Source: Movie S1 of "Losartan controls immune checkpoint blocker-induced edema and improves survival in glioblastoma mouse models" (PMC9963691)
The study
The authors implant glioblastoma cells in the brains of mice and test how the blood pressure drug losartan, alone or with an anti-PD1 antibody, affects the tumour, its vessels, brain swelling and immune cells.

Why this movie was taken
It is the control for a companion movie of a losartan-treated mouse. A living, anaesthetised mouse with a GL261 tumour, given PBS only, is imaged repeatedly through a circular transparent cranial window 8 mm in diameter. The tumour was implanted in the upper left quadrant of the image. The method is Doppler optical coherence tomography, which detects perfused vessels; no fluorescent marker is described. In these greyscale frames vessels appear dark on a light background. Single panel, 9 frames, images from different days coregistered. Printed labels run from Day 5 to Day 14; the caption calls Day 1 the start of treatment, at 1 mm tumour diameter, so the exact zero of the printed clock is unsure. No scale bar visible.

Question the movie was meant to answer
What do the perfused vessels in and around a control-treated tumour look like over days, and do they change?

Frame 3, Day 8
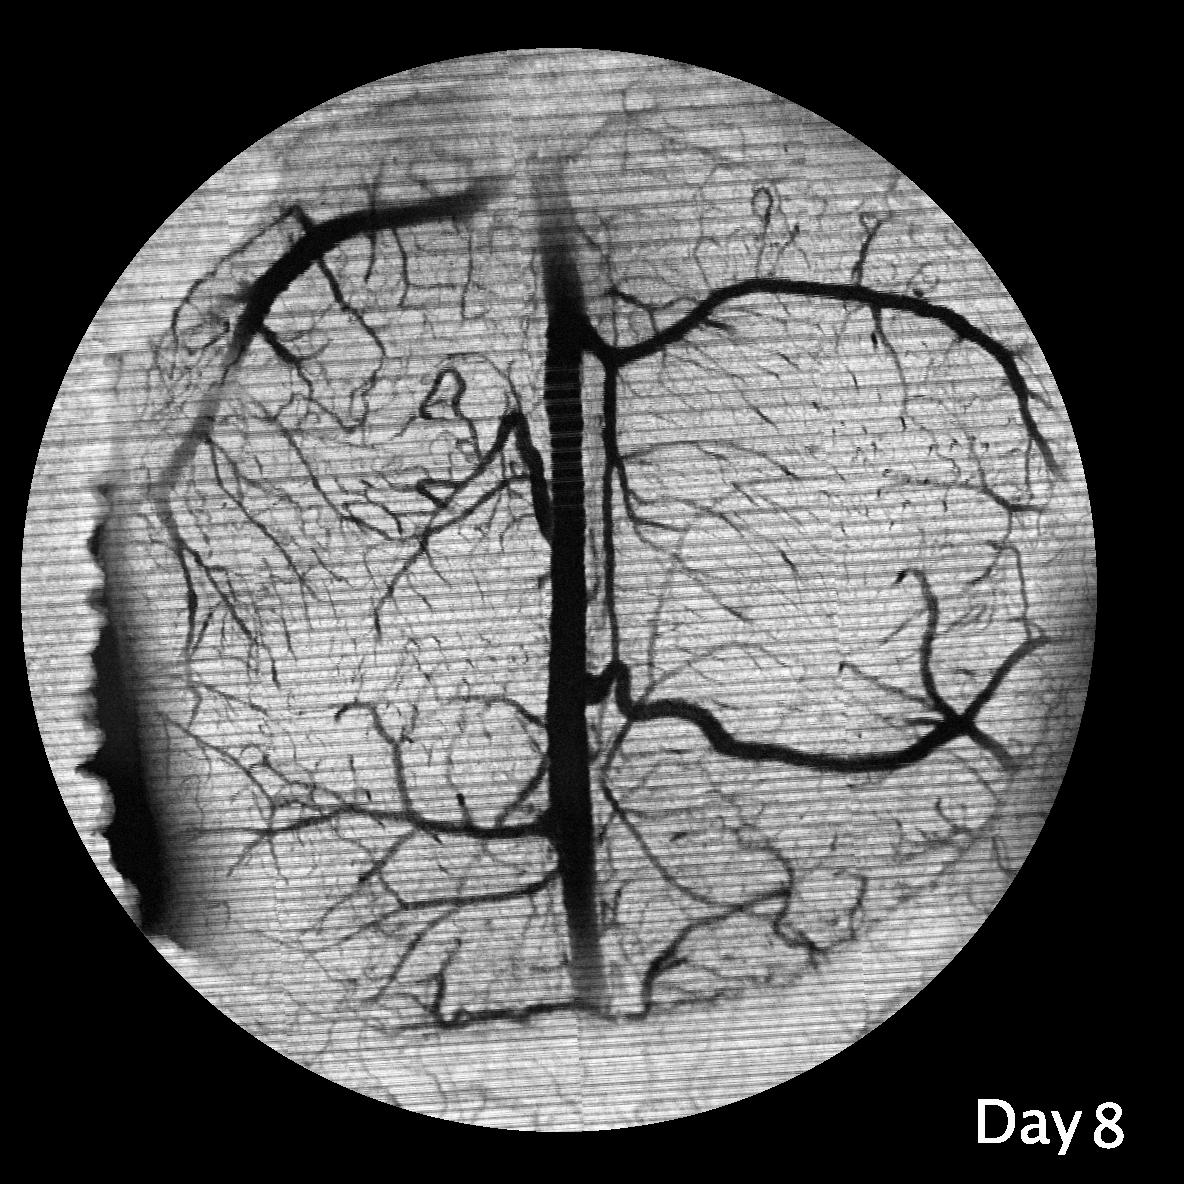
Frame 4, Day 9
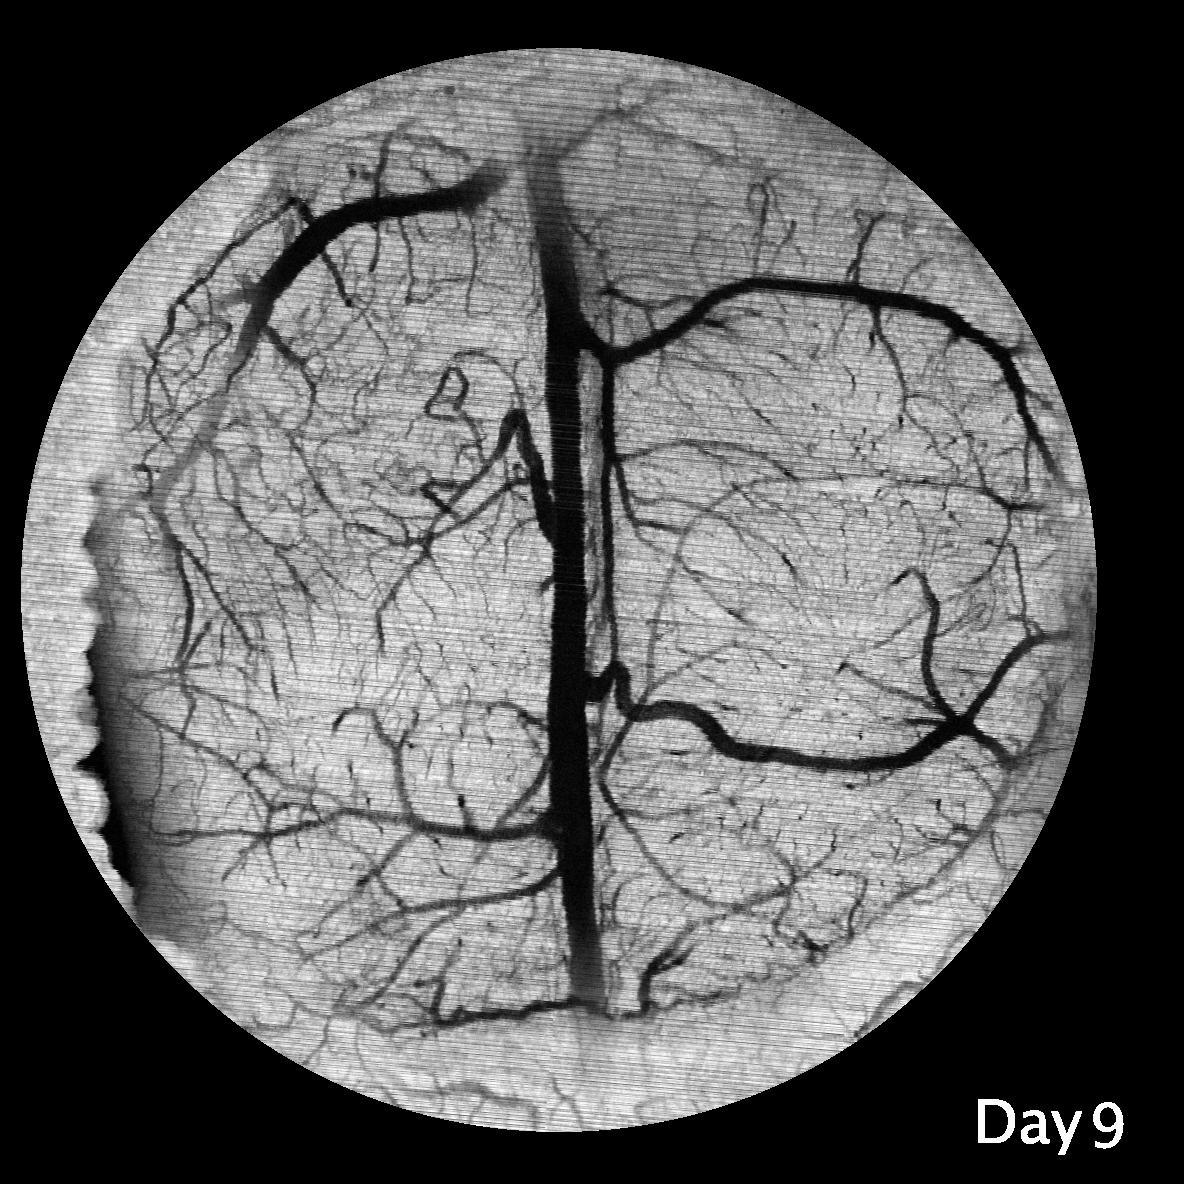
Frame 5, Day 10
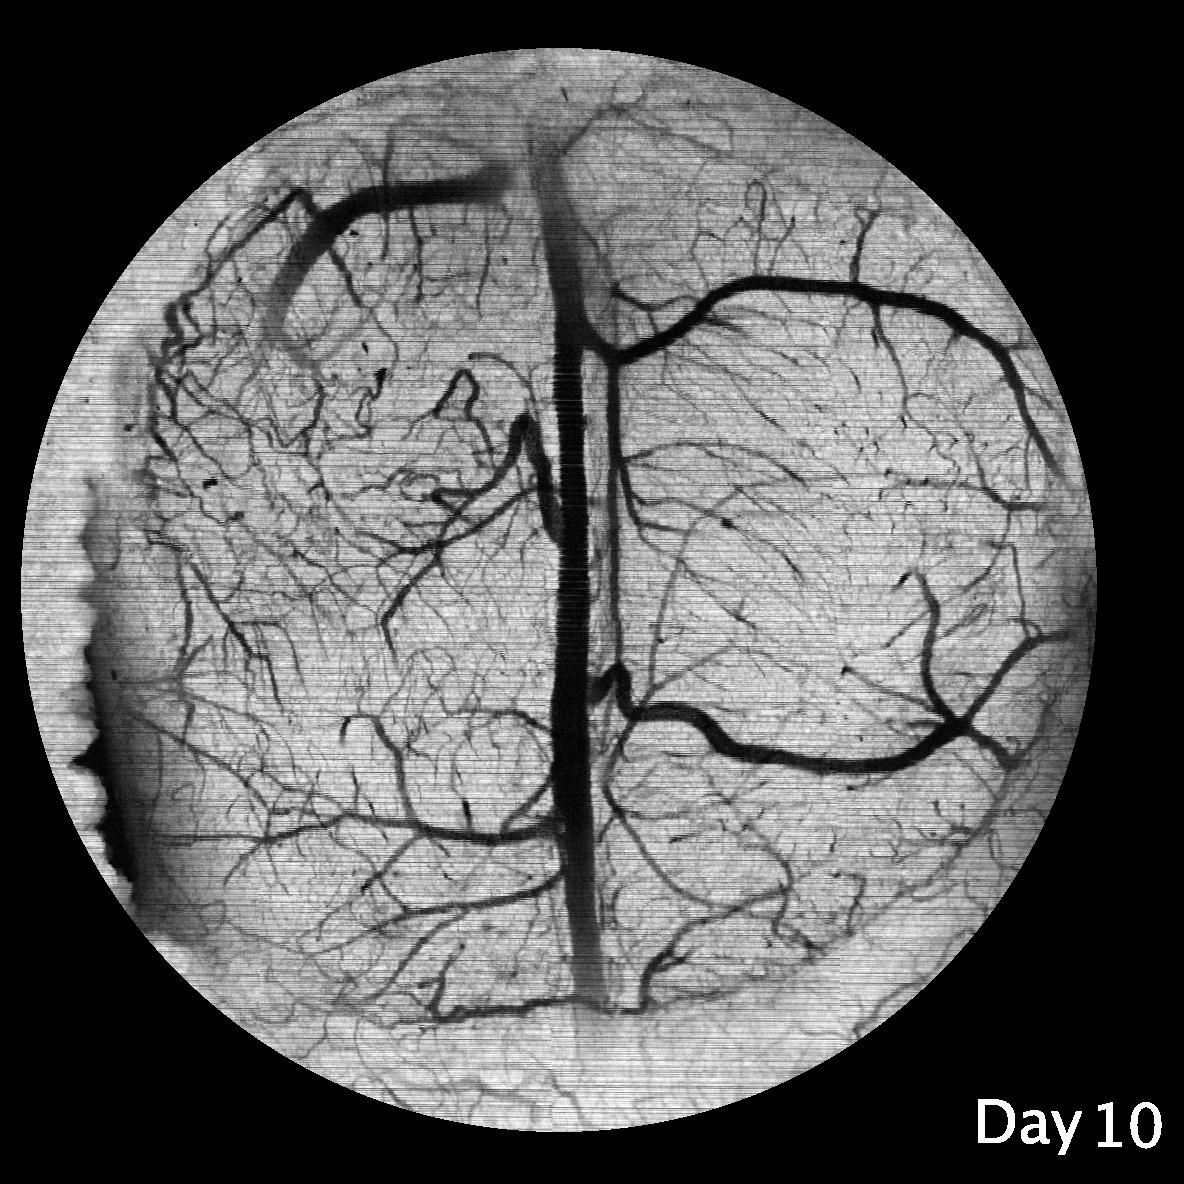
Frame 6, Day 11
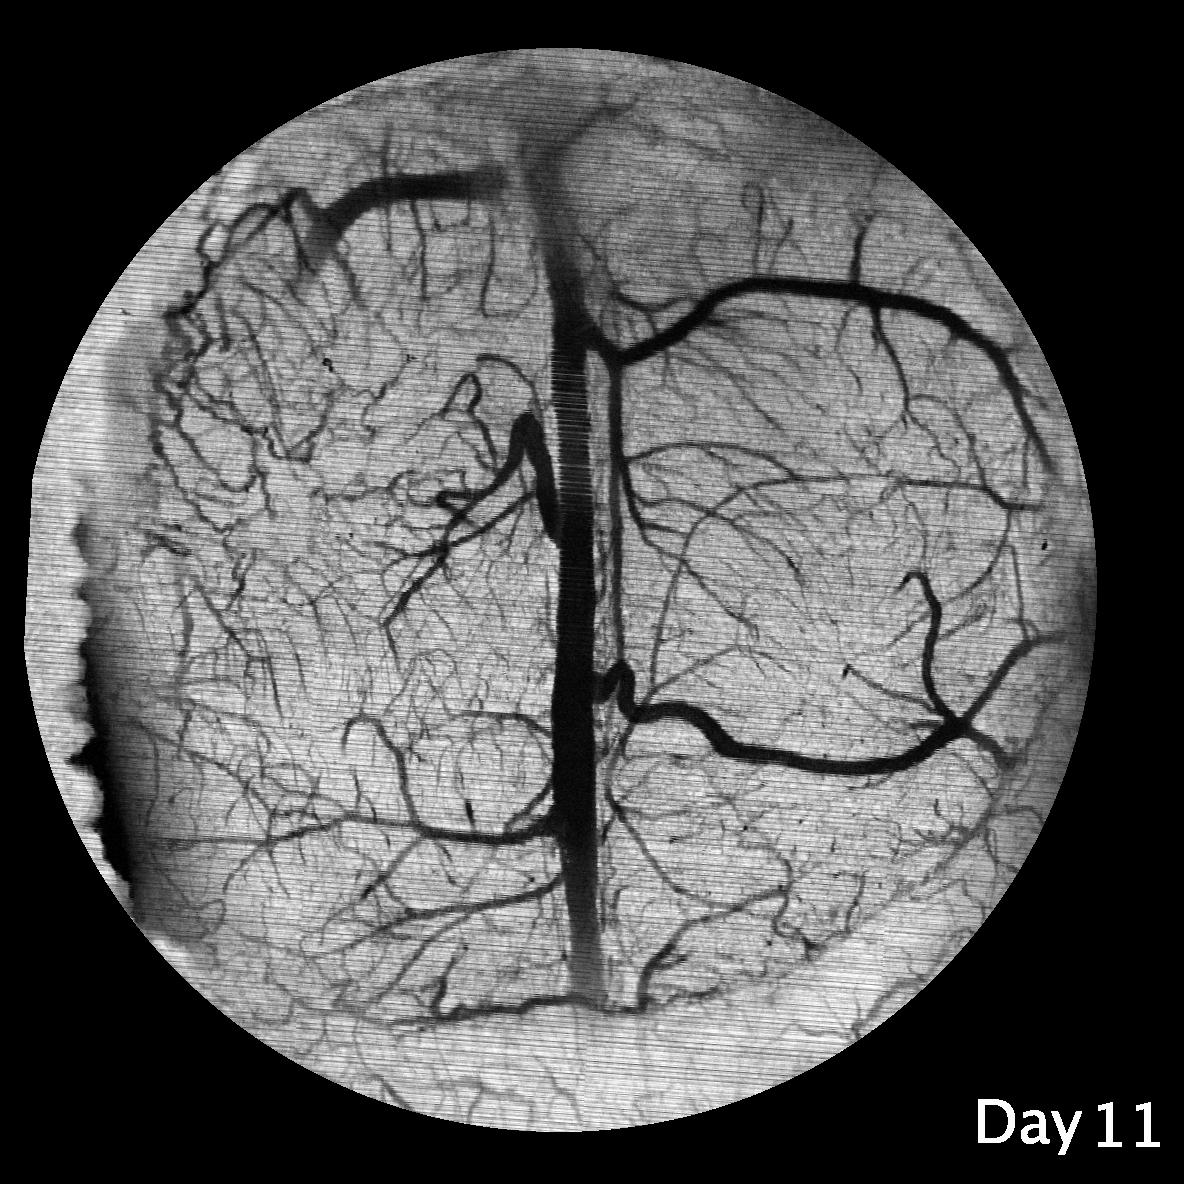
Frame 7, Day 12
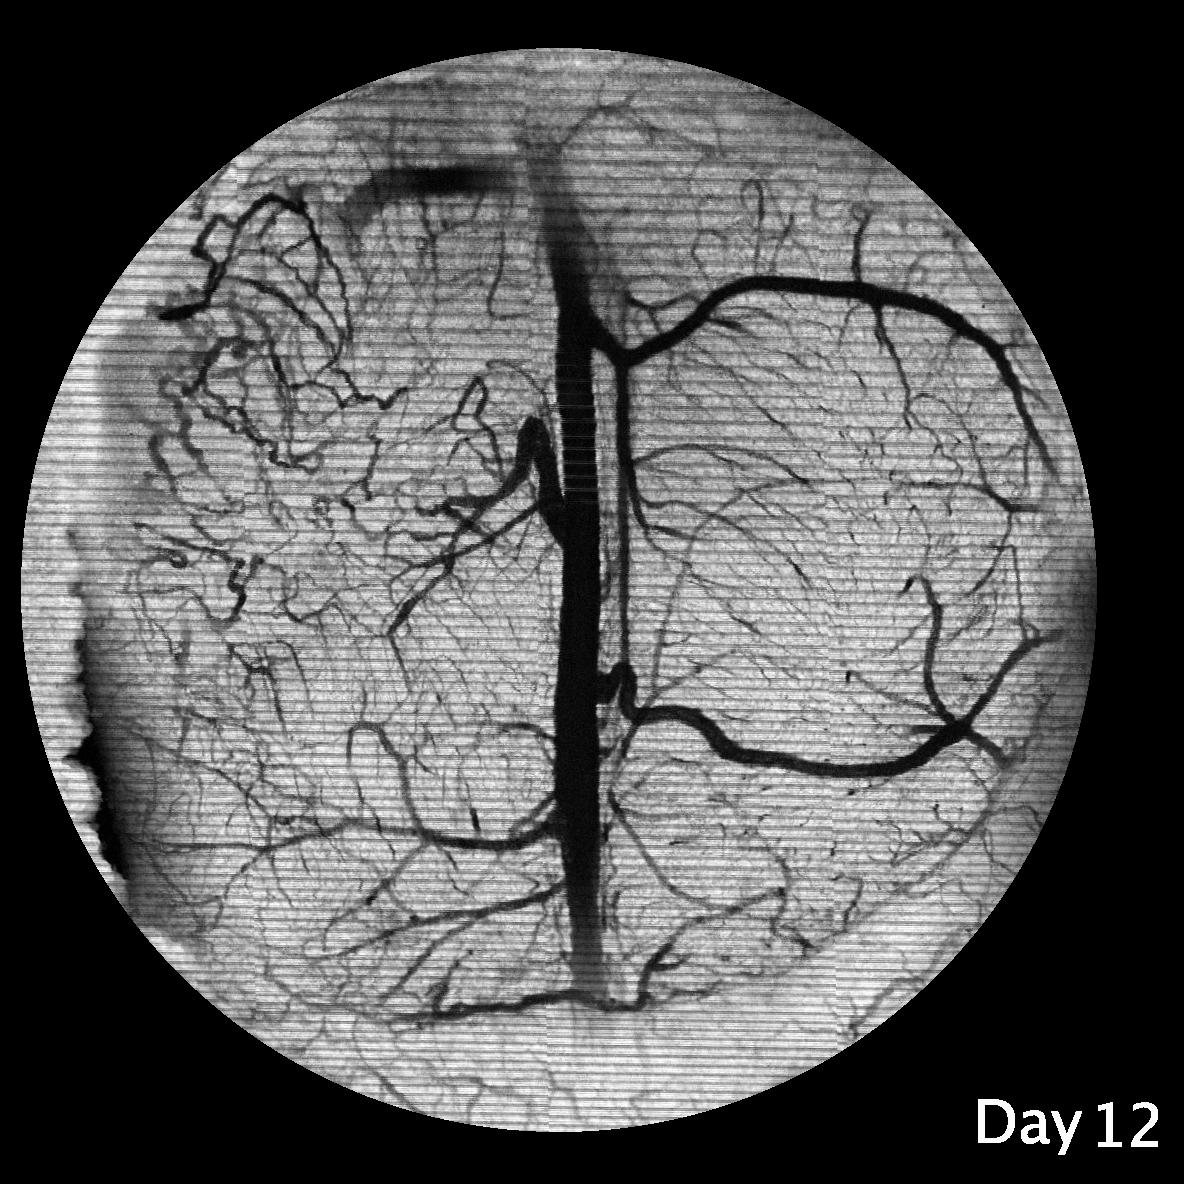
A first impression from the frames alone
The main draining vein loses its flow signal in one direction, from the lateral end toward the sinus, with a broad, blurred end. Seen: the lateral stretch pales by Day 8. The fading end then moves toward the sinus at every session until almost nothing is left on Day 14. The end stays broad and blurred instead of tapering. Inference: an orderly front suggests a spreading cause, such as tumour growing over the vein, the vein being pushed below the imaged depth, or a stagnant or clotted column extending downstream. Simple squeezing should thin the vein. The background predicts vessel changes but not a travelling front of this kind.

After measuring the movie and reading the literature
A tumour-side vein fades steadily towards the midline
In the one control mouse filmed, a large surface vein beside a growing brain tumour shifts forward and its flow signal fades day by day from the far end towards the midline; whether the vein is being covered, slowed or closed cannot be settled from these flat images.

The cause cannot be tested here: there are no depth sections, no tumour label and no dye. What follows separates what is seen from what is guessed, and concerns one vein in one control mouse.

Seen. A large surface vein arches over the front of the implanted hemisphere to the front of the sinus. From Day 8 its lateral trunk pales, and the pale zone advances towards the sinus in five of five intervals to Day 13. The dark part shortens from 2.38 to 0.51 mm. Opposite-side veins and the sinus keep their contrast on nine of nine days. Meanwhile the vein shifts about half a millimetre forward. The trunk does not narrow, and the medial part widens. The observation is confirmed.

Inferred. The best guess, at about even odds, is that the expanding mass pushes the vein out of the well-detected depth or covers it. Fine vessels cross the blurred vein by eye, and a tributary trunk is still dark on Days 8 and 9 beside a paled trunk, which suggests that blood still passed. Two measurements went against this. The sides of the pale vein are no softer than those of the dark part, and fine vessels inside the pale lumen could not be shown on Days 9 and 10.

The losartan movie does not repeat the front (0 of 1). There the vein pales in its middle between dark ends, reaching 0.31 on Day 19 and reading 0.80 on Day 20. That argues against a lasting clot, but the signal also follows the display background, so settings may contribute. A side branch leaving at the start of the pale stretch enlarges and reaches the neighbouring vein by Day 20. This looks like a collateral and keeps slowed or obstructed outflow alive as the main rival (35%). Acquisition alone is about 10% and a clot 5%; a clot after Day 10 is not excluded.

The first reader's point that squeezing should thin the vein fits the measurements. Direction alone decides little: a mass growing from the lateral side would cover, slow or close the lateral end first.

The paper describes chaotic vessels and non-perfused regions but not this vein. Its Fig. 3C shows another control layout in which a thick rim vein stays bright, so fading is not universal. Its Fig. S4C reports more tissue deformation in control than losartan tumours, not significantly. Reviews warn that low OCT signal can pass for non-perfusion. New here is only the measured order and rate in one mouse; reading it as lost flow needs depth data.

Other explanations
1. Slowed or obstructed outflow from mass pressure, with rerouting: about 35%. FOR: in S2 a side branch leaves where the pale stretch begins and enlarges (proximal contrast 0.26 to 0.87, width 10 to 23 px, Day 1 to 20) and reaches the neighbouring vein by Day 20 (distal 0.90); 1 of 1 such vein, losartan mouse. In the main movie a tortuous vessel grows beside the fading vein from Day 8, by eye. Slow flow would give paling with unchanged side edges, as measured. AGAINST: trunk not narrowed; medial part widens; the S2 segment reads dark again on Day 20. Flow direction was never measured.
2. Stagnant or clotted column extending downstream: about 5%. FOR: direction; tributary trunk falls to 0.48 on Day 10. AGAINST: graded partial contrast; tributary still dark on Days 8-9; similar S2 paling reverses. Not excluded after Day 10.
3. Acquisition, window or display only (local tilt, focus, settings): about 10%. FOR: S2 covariation with background; seam and stripe noise. AGAINST: opposite veins and sinus flat on 9 of 9 days; steady over six sessions.
4. Squeezing to a thin lumen: disfavoured in the main vein; only the upstream tributary trunk narrowed.

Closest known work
Nearest opened: PMC9963691 (source): same movie and the general claim of compressed, poorly functional tumour vessels; it lacks the tracked vein, the order of fading and the S2 side branch. PMC12773780 (opened by keyword): states that solid stress in GBM and chronic compression reduce perfusion; no tracked vein. PMC5709745 (opened by keyword): longitudinal glioma vessel imaging, expansion and loss of branching; nothing on a vein fading. PMC6468722 (opened by keyword): longitudinal two-photon in tumour centre; no vein. PMC8126744 (opened by keyword): low OCT signal can masquerade as non-perfusion, in the eye. PMC5457756 (opened by keyword): large choroidal vessels lose signal by masking or fringe washout. PMC8785979 (opened by keyword): multiple-scattering tails under cerebral vessels. PMC8997138 (abstract only): glioma displaces tissue in patients. Ref. 15, the OCT method paper, was searched for and not found. What is left as new: one measured time course of a vein fading in order, in one mouse.

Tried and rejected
First opposite-side coordinates missed the vein (0.07-0.22); redone. Side-edge blur: no difference, counts against burial. Fine vessels inside the pale lumen: not found above tissue level on Days 9-10. Vessel area in the upstream fan: too noisy (control 0.06-0.22), no conclusion; the front-territory rise clears the control range only on Days 12-14 (0.24-0.36). S2 paling against display background: a relation was found and weakens the S2 reversal argument. Day 14 contrast and automatic centres at x=330 (Days 12, 13) and x=390 (Day 13) discarded. Literature searches 14, 18, 20, 24 found no venous front in glioma; a search for collaterals was refused because the quota was spent, so that part was not searched.

